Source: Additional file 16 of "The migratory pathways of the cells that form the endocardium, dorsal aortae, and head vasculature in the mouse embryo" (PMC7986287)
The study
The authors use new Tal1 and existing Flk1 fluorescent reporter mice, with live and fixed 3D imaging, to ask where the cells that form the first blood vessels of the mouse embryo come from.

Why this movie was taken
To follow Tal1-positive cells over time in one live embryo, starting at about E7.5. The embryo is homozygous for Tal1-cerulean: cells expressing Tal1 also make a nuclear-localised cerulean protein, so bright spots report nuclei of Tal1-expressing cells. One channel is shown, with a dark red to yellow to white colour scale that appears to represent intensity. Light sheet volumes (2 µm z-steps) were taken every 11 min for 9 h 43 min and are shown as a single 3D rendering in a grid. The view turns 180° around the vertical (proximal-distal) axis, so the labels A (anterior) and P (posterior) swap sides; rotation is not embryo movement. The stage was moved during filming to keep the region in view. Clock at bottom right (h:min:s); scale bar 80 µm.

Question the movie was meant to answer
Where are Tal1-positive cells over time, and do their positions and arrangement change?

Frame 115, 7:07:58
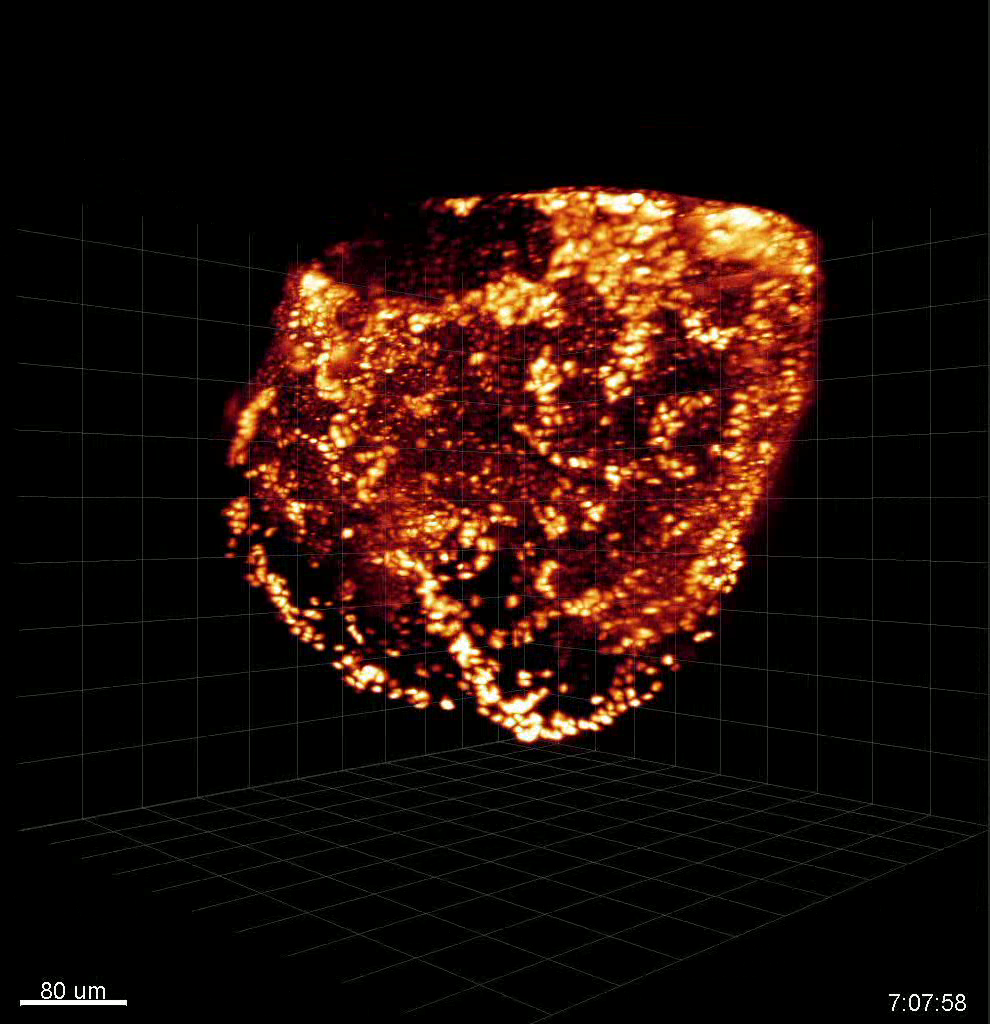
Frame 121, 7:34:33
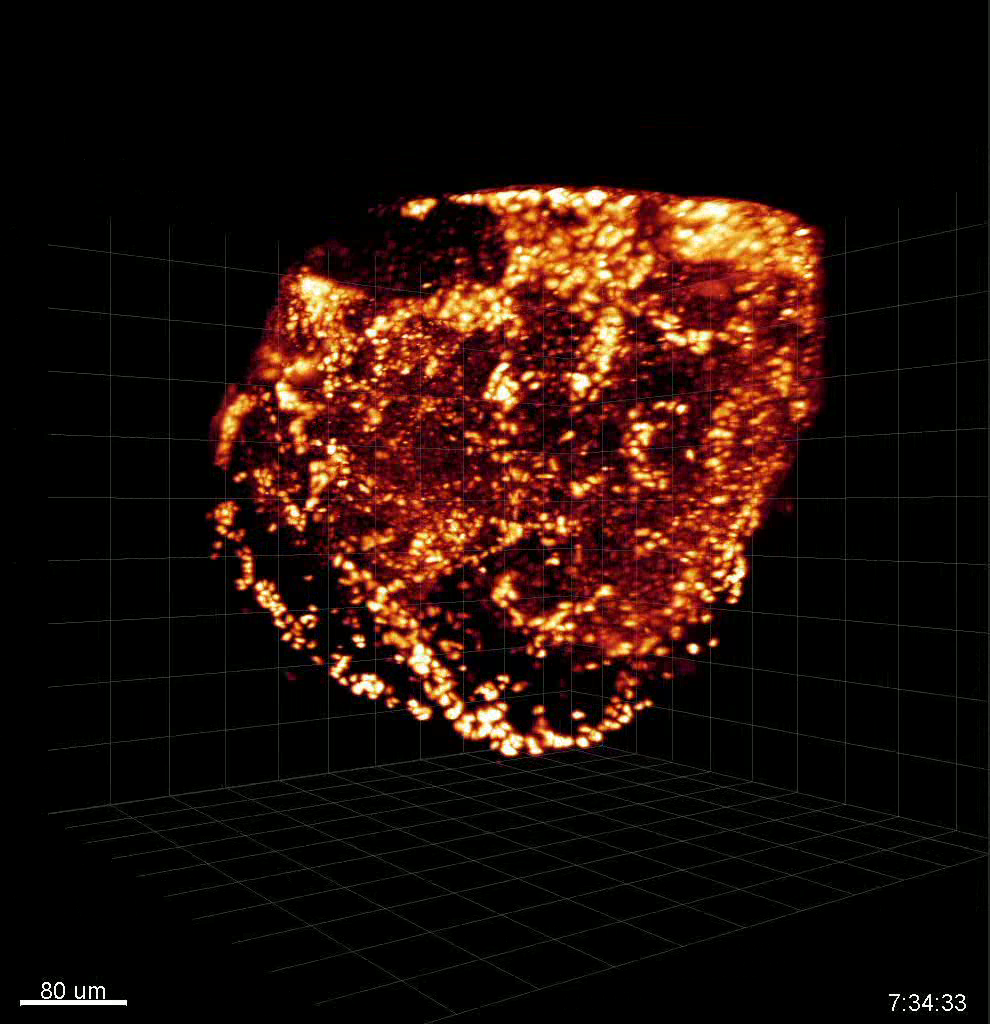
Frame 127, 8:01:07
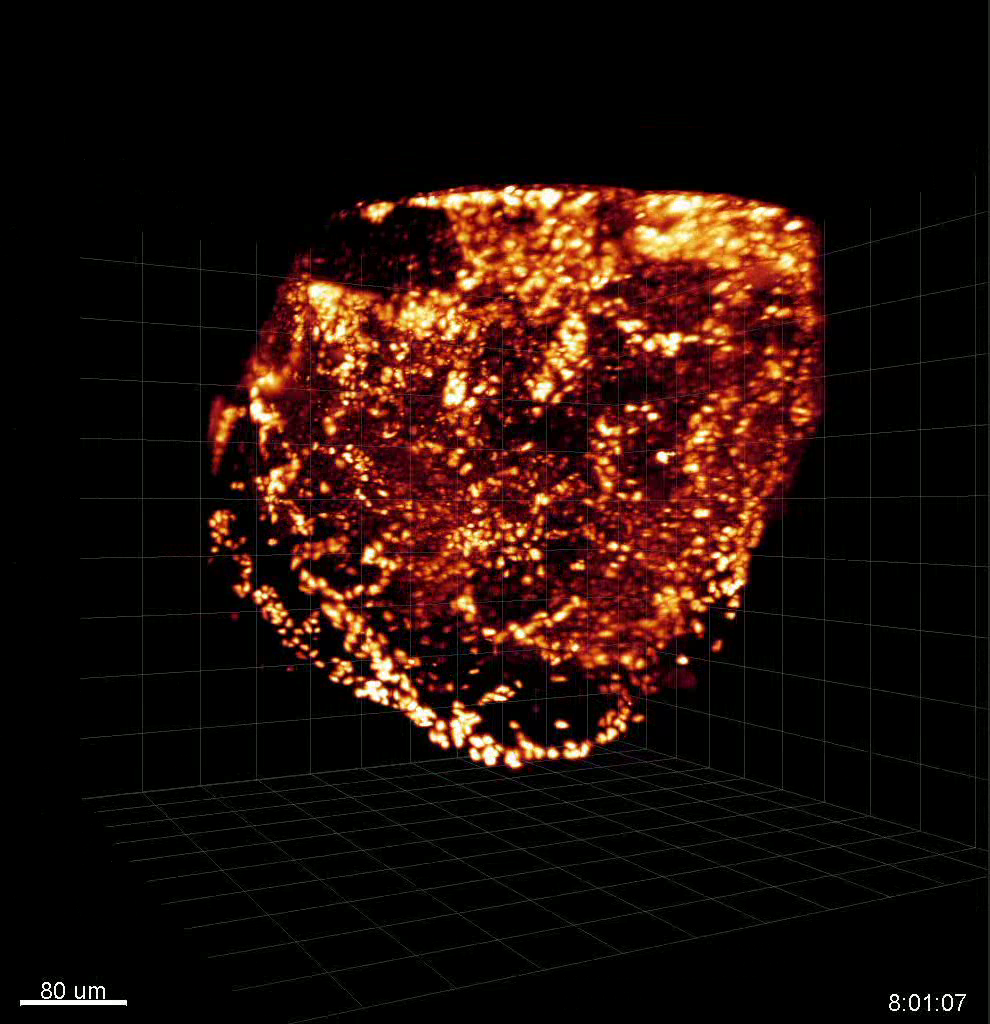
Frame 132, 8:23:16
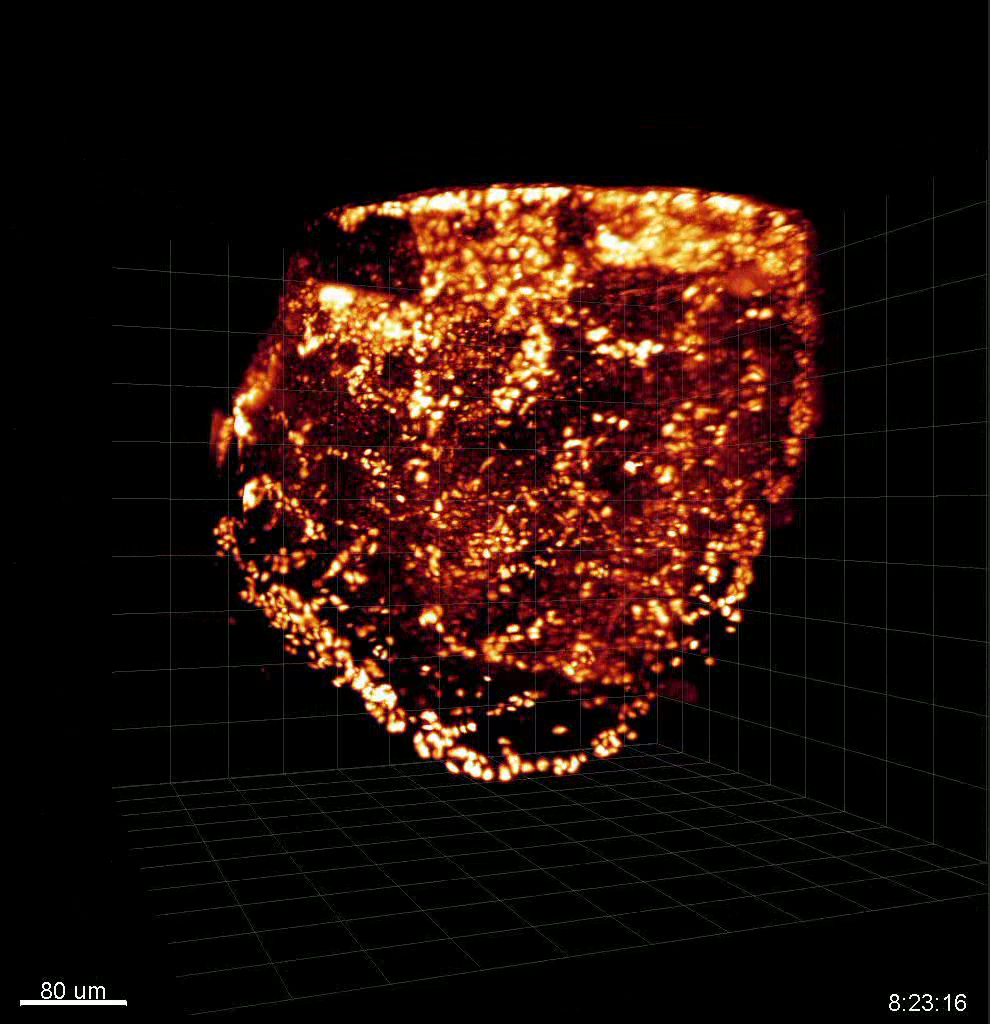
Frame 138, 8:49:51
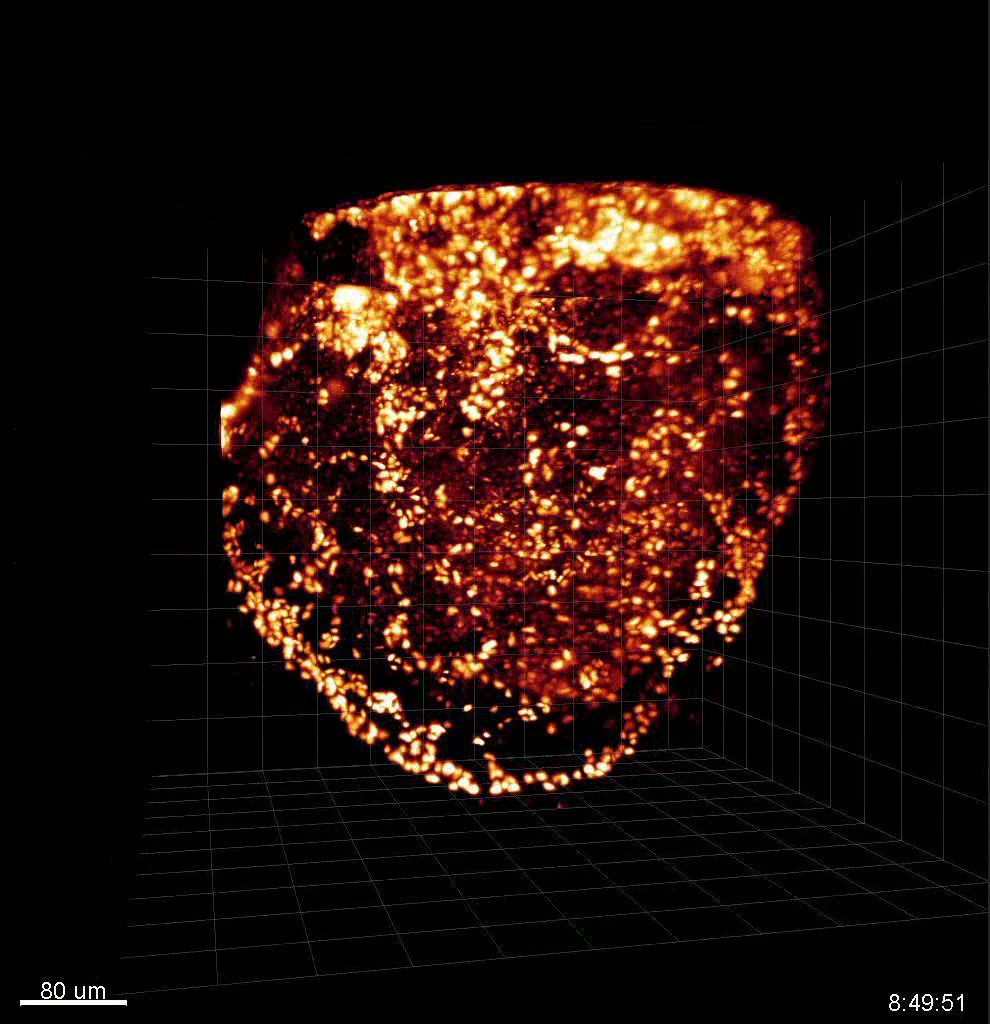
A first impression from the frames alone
Yolk sac and embryo Tal1 cells become linked mainly by a few posterior strands, with a sparse zone beside them. Seen: late in the movie the proximal domain no longer grades evenly into the flank. Toward the anterior, a sparsely labelled zone lies just distal to the bright proximal band. Toward the posterior, the elongated cluster that becomes an oblique strand, and the column beside it, stay joined to the proximal domain. Early frames show a broad continuous gradient on the other flank. Known: in the companion tracks cited in the notes, cells move from the yolk sac edge into the embryo. Inference: traffic between yolk sac and embryo could become channelled along a few cords, possibly the forerunners of later vessel connections, instead of crossing the whole boundary. The notes follow the strands but do not raise the anterior discontinuity. Caveats: the rotating view exposes a different flank, and the stage shift cropped proximal tissue.

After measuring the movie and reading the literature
Yolk sac blood-vessel cells gather into cords
In one live mouse embryo, Tal1 cells just below the bright blood-island band end up denser in posterior cords and sparser toward the front, but this lies largely inside the yolk sac, and whether cells use the cords as routes into the embryo was not tested.

Two tests are missing: counting cells across the true yolk sac/embryo border in three dimensions, and repeating the density map in another embryo. Only renderings of one live embryo are available. What follows is therefore about that embryo.

The late pattern is real in the pictures. Just below the bright band, the posterior part is 2.2 to 3.8 times brighter than the anterior part at frames 138-149, with about twice the spots or more. Two posterior columns run into the band. The main movie cannot show how this arose, because the view turns and a stage step at frames 87-88 removes tissue. In Additional file 20, a fixed view of the same embryo, the posterior/anterior contrast is higher at frame 90 than at frame 1 in 5 of 6 strips, without an upward jump at the stage step in any. Only 3 of 6 rise before that step, so the timing is uncertain. Anterior spots are also dimmer in 13 of 15 comparisons and blurrier in 12 of 15, so depth probably exaggerates the gap. Separately, Additional file 18 shows cells becoming more clumped.

The reader's meaning is not supported. The authors' outlines place the yolk sac well beyond the bright band, labelled blood islands in the E8 movie. The strands therefore lie largely within the yolk sac, not across its border with the embryo. Channelled movement remains untested. My own check partly favours it: at six image lines, 64-86% of crossing tracks lay in the brightest third of the width, 1.3-2.9 times more per spot. That measure favours bright, crowded places and does not use the real border. Against it, cord cells move no faster than others (3.3 against 4.2 pixels per step), and hand-tracked endocardial cells leave along the anterior-lateral edge. Several hand-tracked aorta cells do start near one posterior cord.

The simplest reading is ordinary early yolk sac vessel assembly. The paper says that yolk sac cells cluster into cords in this recording and draws posterior vitelline arteries and anterior veins. Reviews describe spread from blood islands into a plexus. That the posterior cords become vitelline arteries is inferred. The only part I did not find in print is the sparser anterior zone, in one embryo, with no obvious counterpart in the fixed E8 movie, whose display is saturated. It is a weak lead.

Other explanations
1) Posterior cords as the main yolk sac-to-embryo route: about 10%, raised from 4%. Missing test: crossings at the true border in 3D. For: in file 18, of tracks of 4 or more points crossing image lines at y=60, 100, 150, 200, 250 and 300, 52/81, 60/83, 50/60, 51/65, 51/61 and 61/71 crossed in the brightest third of the width; rate per detected spot is 1.3-2.9x higher there. This test is biased: the bright third is where cells are, bright spots track more easily, and the lines lie at arbitrary image positions. About five of about eight hand-tracked aorta cells start near one posterior cord (Fig. 3A3). Against: cord spots move no faster (median 3.3 against 4.2 px/step, n=32 each); crossings occur in every x bin, while tracks drawn to the endocardium (about six or seven) leave the anterior-lateral edge (Fig. 3C). 
2) Depth blur, fold or display scaling as a substantial contributor to the anterior gap: about 35%. For: 13 of 15 lower contrast, 12 of 15 wider spots; single-angle imaging. Against: thinning is restricted to one height, and counts in the band at the same side are nearly even. 
3) Rotation or stage crop explains it: about 10%. They do confound the main movie. Against: fixed view, 0 of 6 upward jumps at the step. For: half the strips rise only after it. 
4) Anterior loss of reporter: about 10%, untested.

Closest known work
Nearest: PMC7986287 (source, main text sections and passages read): same recording; reports yolk sac cords and posterior vitelline arteries. Left as new: only the sparser anterior zone below the band, in one embryo and possibly depth-affected. PMC4138559 (opened, passages): endothelial cells migrate distally from the blood islands into the yolk sac and form a capillary plexus by about E8.5; same process, and the passages read mention no anterior-posterior bias. PMC11137303 (opened, passages): same account, cites the source. PMC2478714 and PMC5400512: listed in searches, not opened.

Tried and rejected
Early against late frames of the main movie: rejected, view and stage change. Unmasked red signal in file 20: replaced, since drawn tracks contaminate it. A single strip in file 20: replaced by six, which weakened the timing claim. Claim that gaps newly open on both sides of the cords: withdrawn. Claim that crossing counts show no channelling: withdrawn after the in/out test. Fixed E7.75/E8 movies as repeats: saturated. Not possible: cylindrical unwrapping and crossings at the real border (no raw volumes); a second live embryo of this region (none among movies opened).

